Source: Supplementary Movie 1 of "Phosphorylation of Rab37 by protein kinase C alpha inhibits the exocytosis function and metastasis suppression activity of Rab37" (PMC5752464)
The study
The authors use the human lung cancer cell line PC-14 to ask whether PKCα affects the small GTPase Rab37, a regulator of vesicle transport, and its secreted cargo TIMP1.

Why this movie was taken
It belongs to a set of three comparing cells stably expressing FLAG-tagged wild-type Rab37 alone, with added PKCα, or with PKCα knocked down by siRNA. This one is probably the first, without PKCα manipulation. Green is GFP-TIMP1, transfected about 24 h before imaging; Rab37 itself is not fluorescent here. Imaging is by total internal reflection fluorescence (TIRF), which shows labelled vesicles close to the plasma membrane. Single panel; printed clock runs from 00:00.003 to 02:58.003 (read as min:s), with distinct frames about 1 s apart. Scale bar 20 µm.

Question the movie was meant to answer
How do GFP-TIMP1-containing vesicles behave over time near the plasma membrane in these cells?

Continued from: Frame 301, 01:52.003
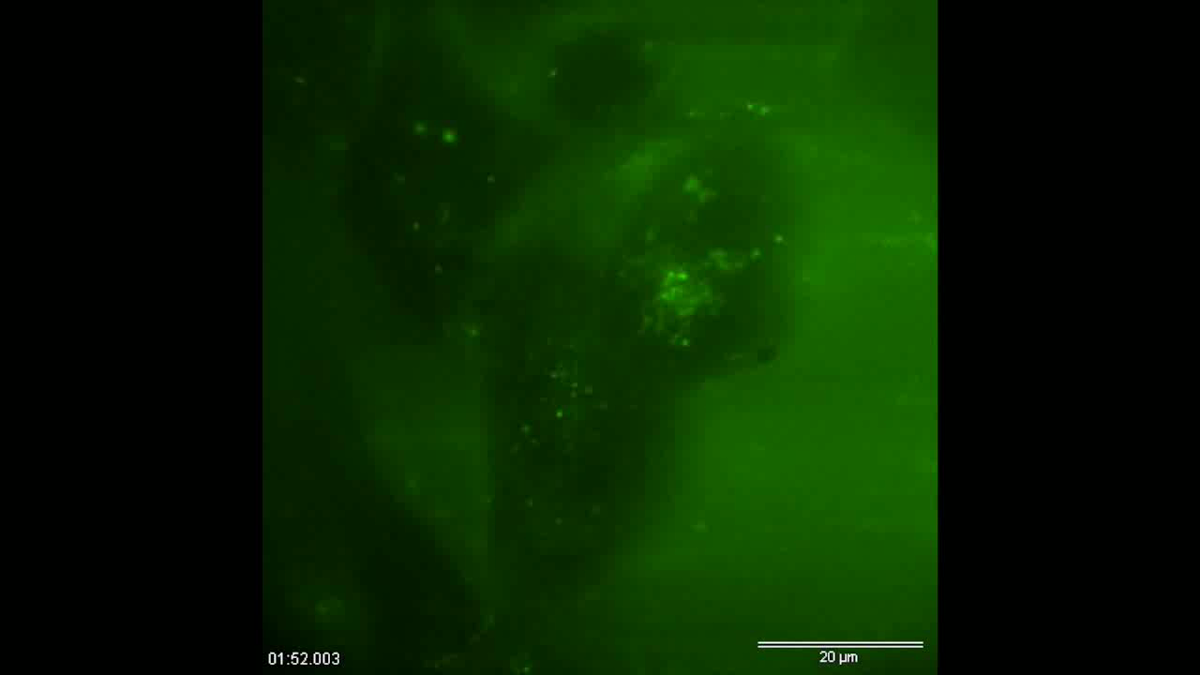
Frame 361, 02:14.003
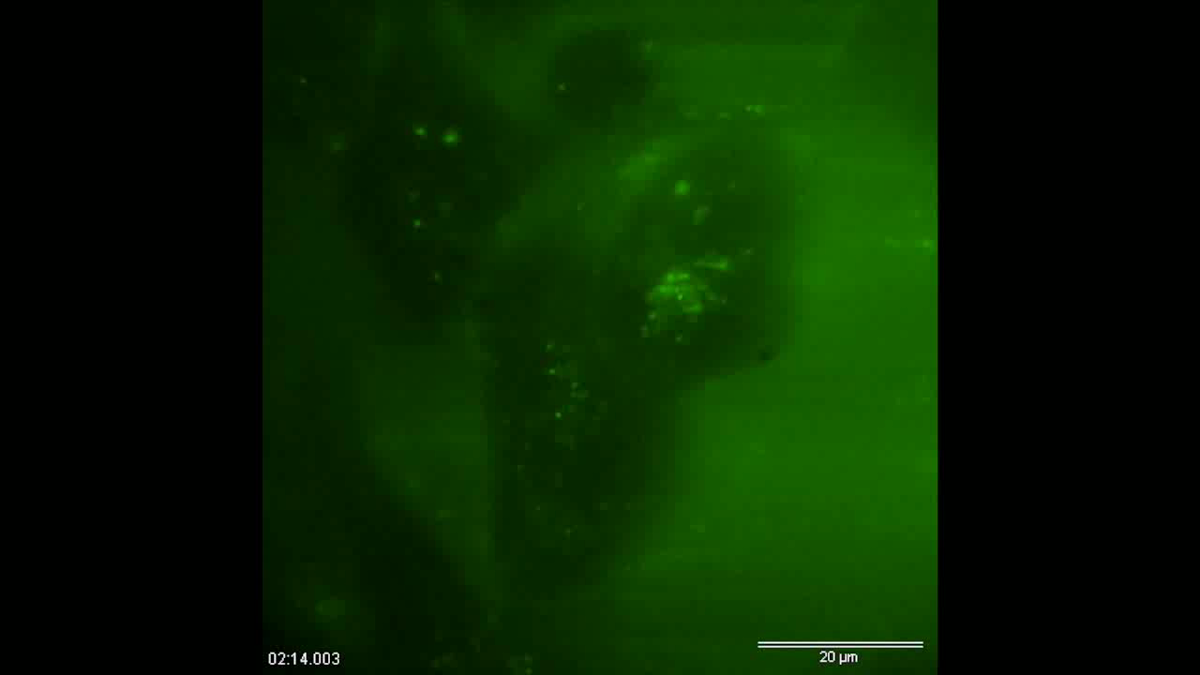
A second TIMP1 carrier leaves the tip of the pool and becomes a candidate for secretion. It stands clear of the tip at 112 s, moves little, becomes one of the brightest puncta outside the pool at 114 s, and is gone at 116 s. Brightening followed by loss within 2 s is what arrival at the membrane and fusion would give; the tip group does not brighten afterwards, which weakens the idea that it slipped back. No cloud surrounds the site, however, and retreat into the cytoplasm cannot be excluded. The carrier that made the outward trip behaves differently: it slows near the cell margin, creeps about 2.5 µm farther by 128 s, dims gradually and is gone by 132 s, more like departure from the illuminated layer.

The soft TIMP1-containing body above the pool pulls apart. Its two lobes still touch at 116 s, are distinct by about 124 s and lie roughly 4 µm apart at 134 s, having moved in different directions. Fission of one compartment, with motors drawing the halves apart, would explain this, but two adjoining organelles could also separate.

The arm at the pool's tip compacts, then becomes a straight streak by 134 s, again tubule-like. In the sparse cell, one of the brightest pair shifts about 0.5 µm and returns. The bright trail carrier stays put.

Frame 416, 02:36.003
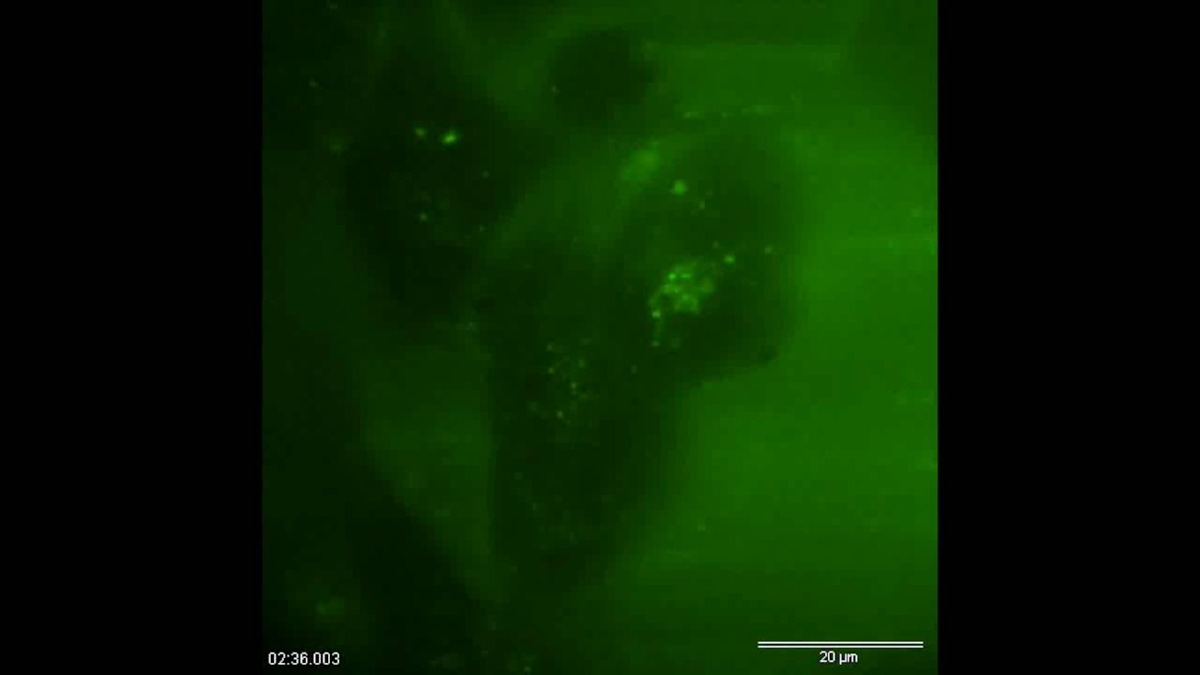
The connected-looking membrane at the pool's tip breaks up again, leaving discrete TIMP1 carriers. The streak is continuous until 138 s and beaded by 142 s. By 148 s it has left a compact punctum clear of the pool, with a fainter one about 5 µm further out that sharpens by 156 s. Repeated extension and breakup favours tubules supplying carriers, but no scission is resolved. Scattered puncta on the near side line up from about 148 s into a beaded strand some 4 µm long, perhaps on a microtubule.

Of the two separated soft bodies, one persists while the other fades by about 148 s, probably moving deeper. At the upper cell margin, sharp puncta at 138 to 142 s give way to a broad glow that strengthens through 156 s. A fusion cloud should disperse within seconds, so a deeper compartment is likelier.

In the sparse cell, one small carrier travels about 4.4 µm toward the lower edge between 134 and 144 s, at roughly 0.4 µm/s, a directed run of the kind microtubule motors give, and then fades. A separate carrier appears at that edge by 142 s, brightens in place through about 152 s, is still strong at 154 s and is only a trace at 156 s. Long residence followed by abrupt loss suggests docking and release, but no cloud is seen and a quick retreat is possible.

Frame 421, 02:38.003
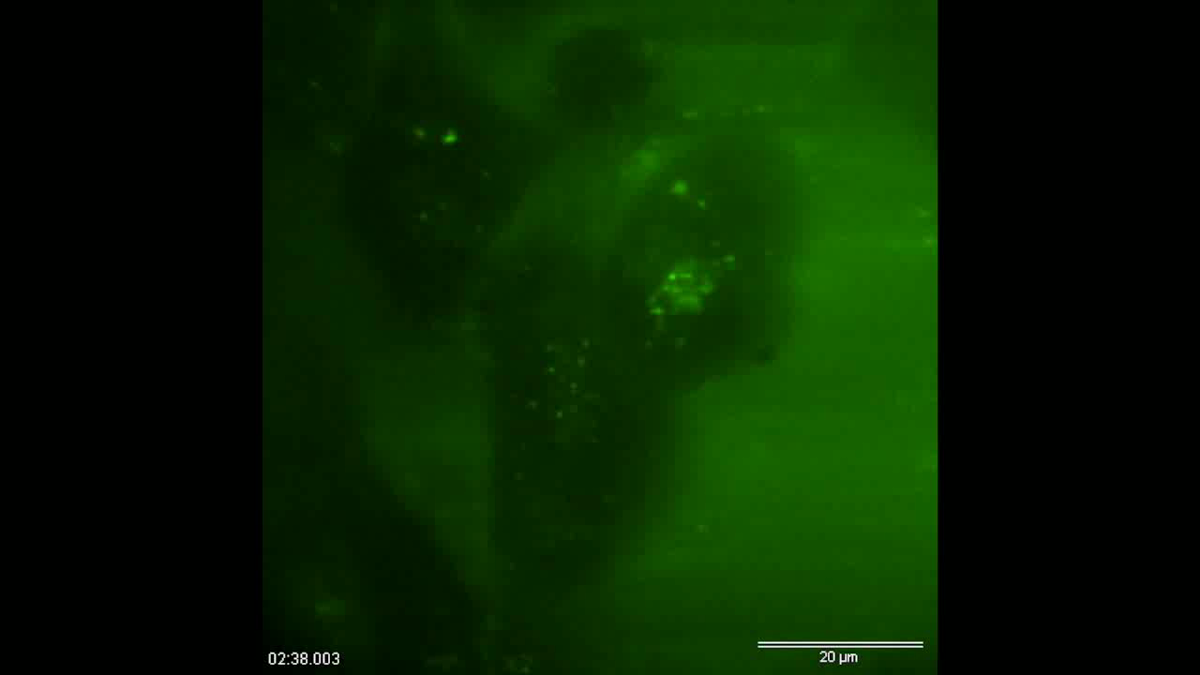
The TIMP1 strand on the pool's near side comes apart within two seconds. Its inner bead stays bright at the pool edge, the stretch beyond it shrinks to a dim stub, and a faint punctum lies about 1 µm to the side of where the outer bead was. A tubule retracting or breaking would leave this, as would carriers leaving a shared microtubule, so the strand was at most a transient link.

Beyond the tip, the outermost carrier, which had just sharpened, dims to a faint trace while its inner companion stays and dims slightly. A trace left at the same place suggests a small move in depth more than complete release. Secreted cargo can disperse in under a second, so frames 2 s apart could miss a real fusion, and the absence of a cloud is weak evidence against one.

Above the pool, a small carrier beside the soft body becomes more distinct, probably nearing the membrane. The brightest pair in the sparse cell and the bright trail carrier hold position over this step.

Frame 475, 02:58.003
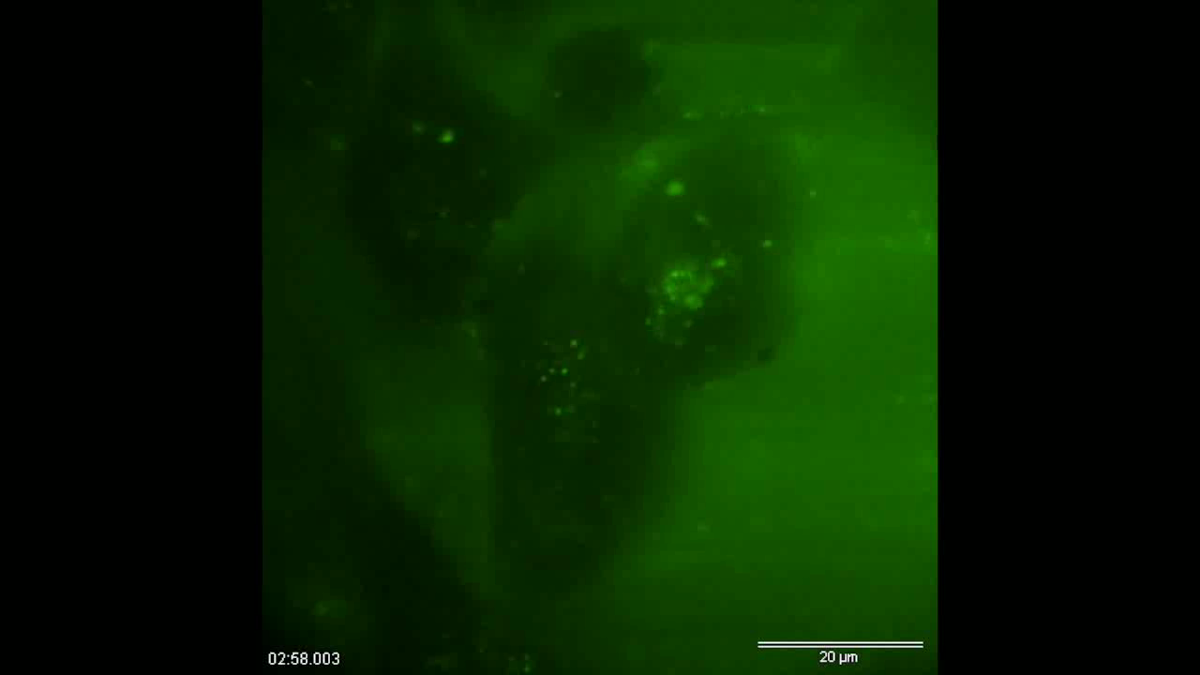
TIMP1 traffic ends much as it began, with a retained pool exchanging carriers at its edges and no bulk discharge. The near-side bead dims by 164 s, and that margin loosens into several puncta spread over about 4 µm, so membrane there has probably fragmented or shed carriers. The outermost carrier near the far margin, nearly lost at 158 s, is visible again at 160 s, sharp by 168 s and still present at 178 s, never more than about 1 µm away. It is most likely the same carrier, so its fading was a change in depth and not fusion.

Beside the soft body, a small carrier draws out into a soft streak from 160 s until about 176 s and ends compact again about 2 µm nearer the pool, further evidence of inward movement. In the trail, two carriers stay side by side from 168 s onward, as tethered vesicles would, and the bright carrier beside them has kept within about 1 µm of its starting place throughout. It has nevertheless lost more than half its signal, so bleaching probably explains much of the general dimming. The brightest sparse-cell pair persists, dimmer.

Over three minutes, tethering, short runs and reversals are clear; the rate of TIMP1 release, and Rab37's part in it, are not.

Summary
TIMP1, a secreted metalloproteinase inhibitor, leaves the ER and Golgi in carriers that microtubule motors bring to the plasma membrane, where Rab37 is thought to aid docking and fusion. Here one cell keeps a crowded GFP-TIMP1 pool throughout, while a neighbour starts with a few separated vesicles. From 0 to 24 s, carriers mix pauses, short runs and reversals, and some appear at the periphery. Between 52 and 64 s cargo from the pool's edge stretches toward a soft body above it, and a carrier merges with that body. By 68 s the pool has formed connected-looking arms, which break into puncta by 90 s; similar extensions recur near 102 and 134 s. One carrier makes a sustained outward trip from 104 s, nears the cell margin by 112 s and fades by 132 s; a second leaves the tip, brightens at 114 s and is gone at 116 s. The soft body separates into two between 116 and 134 s. By 178 s the pool remains but is dimmer, and fewer vesicles are visible in the sparse cell and the trail. Bleaching probably explains much of this, since a carrier that never moved also lost more than half its signal; release and retreat from the illuminated layer could contribute.

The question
The movie answers this partly. Near the membrane, TIMP1 vesicles are a mixed population. Some stay within about 1 µm for long periods, probably tethered: a bright trail carrier does so for all 178 s. Others creep, as in the sparse-cell pair, whose gap halves from about 7.5 to 3.6 µm between 24 and 112 s. Others move in stop-and-go steps or runs of about 0.4 µm/s (4 to 10 s, 104 to 112 s, 134 to 144 s), or return toward the pool (22 and 60 s). Many fade slowly and some reappear, consistent with movement in depth. Four bright carriers instead vanish within about 2 s (after 94, 108, 114 and 154 s); these are the best candidates for secretion. Fusion is not shown, because no spreading cloud was identified and frames 2 s apart could miss one. One movie with an uncertain condition and unlabelled Rab37 cannot show the effect of either Rab37 or PKCα.

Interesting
First, the pool's arms extend and break up repeatedly (68 to 90, 102, 134 to 142 s). They may be Golgi or endosomal tubules that produce carriers. My confidence is moderate, since aligned vesicles could look the same. Co-imaging Golgi and endosomal markers at faster frame rates, with and without nocodazole, would test this.

Second, the soft body appears to receive a carrier (62 to 64 s) and later separates into two bodies about 4 µm apart (116 to 134 s). It could be an endosome or lysosome that takes in and sorts TIMP1, implying that some cargo is diverted from secretion. Confidence is low; Rab7 or LAMP1 labelling and a test for uptake of added TIMP1 would help.

Third, puncta recur in a row along the upper cell margin (0, 18, 68, 134 and 178 s), although individual ones change. This may be a preferred delivery site; in HeLa cells, post-Golgi carriers are delivered to secretion hotspots beside focal adhesions (PMC6605799). Confidence is low to moderate; pH-sensitive TIMP1 imaged with paxillin or EB1 would show whether fusion concentrates there.

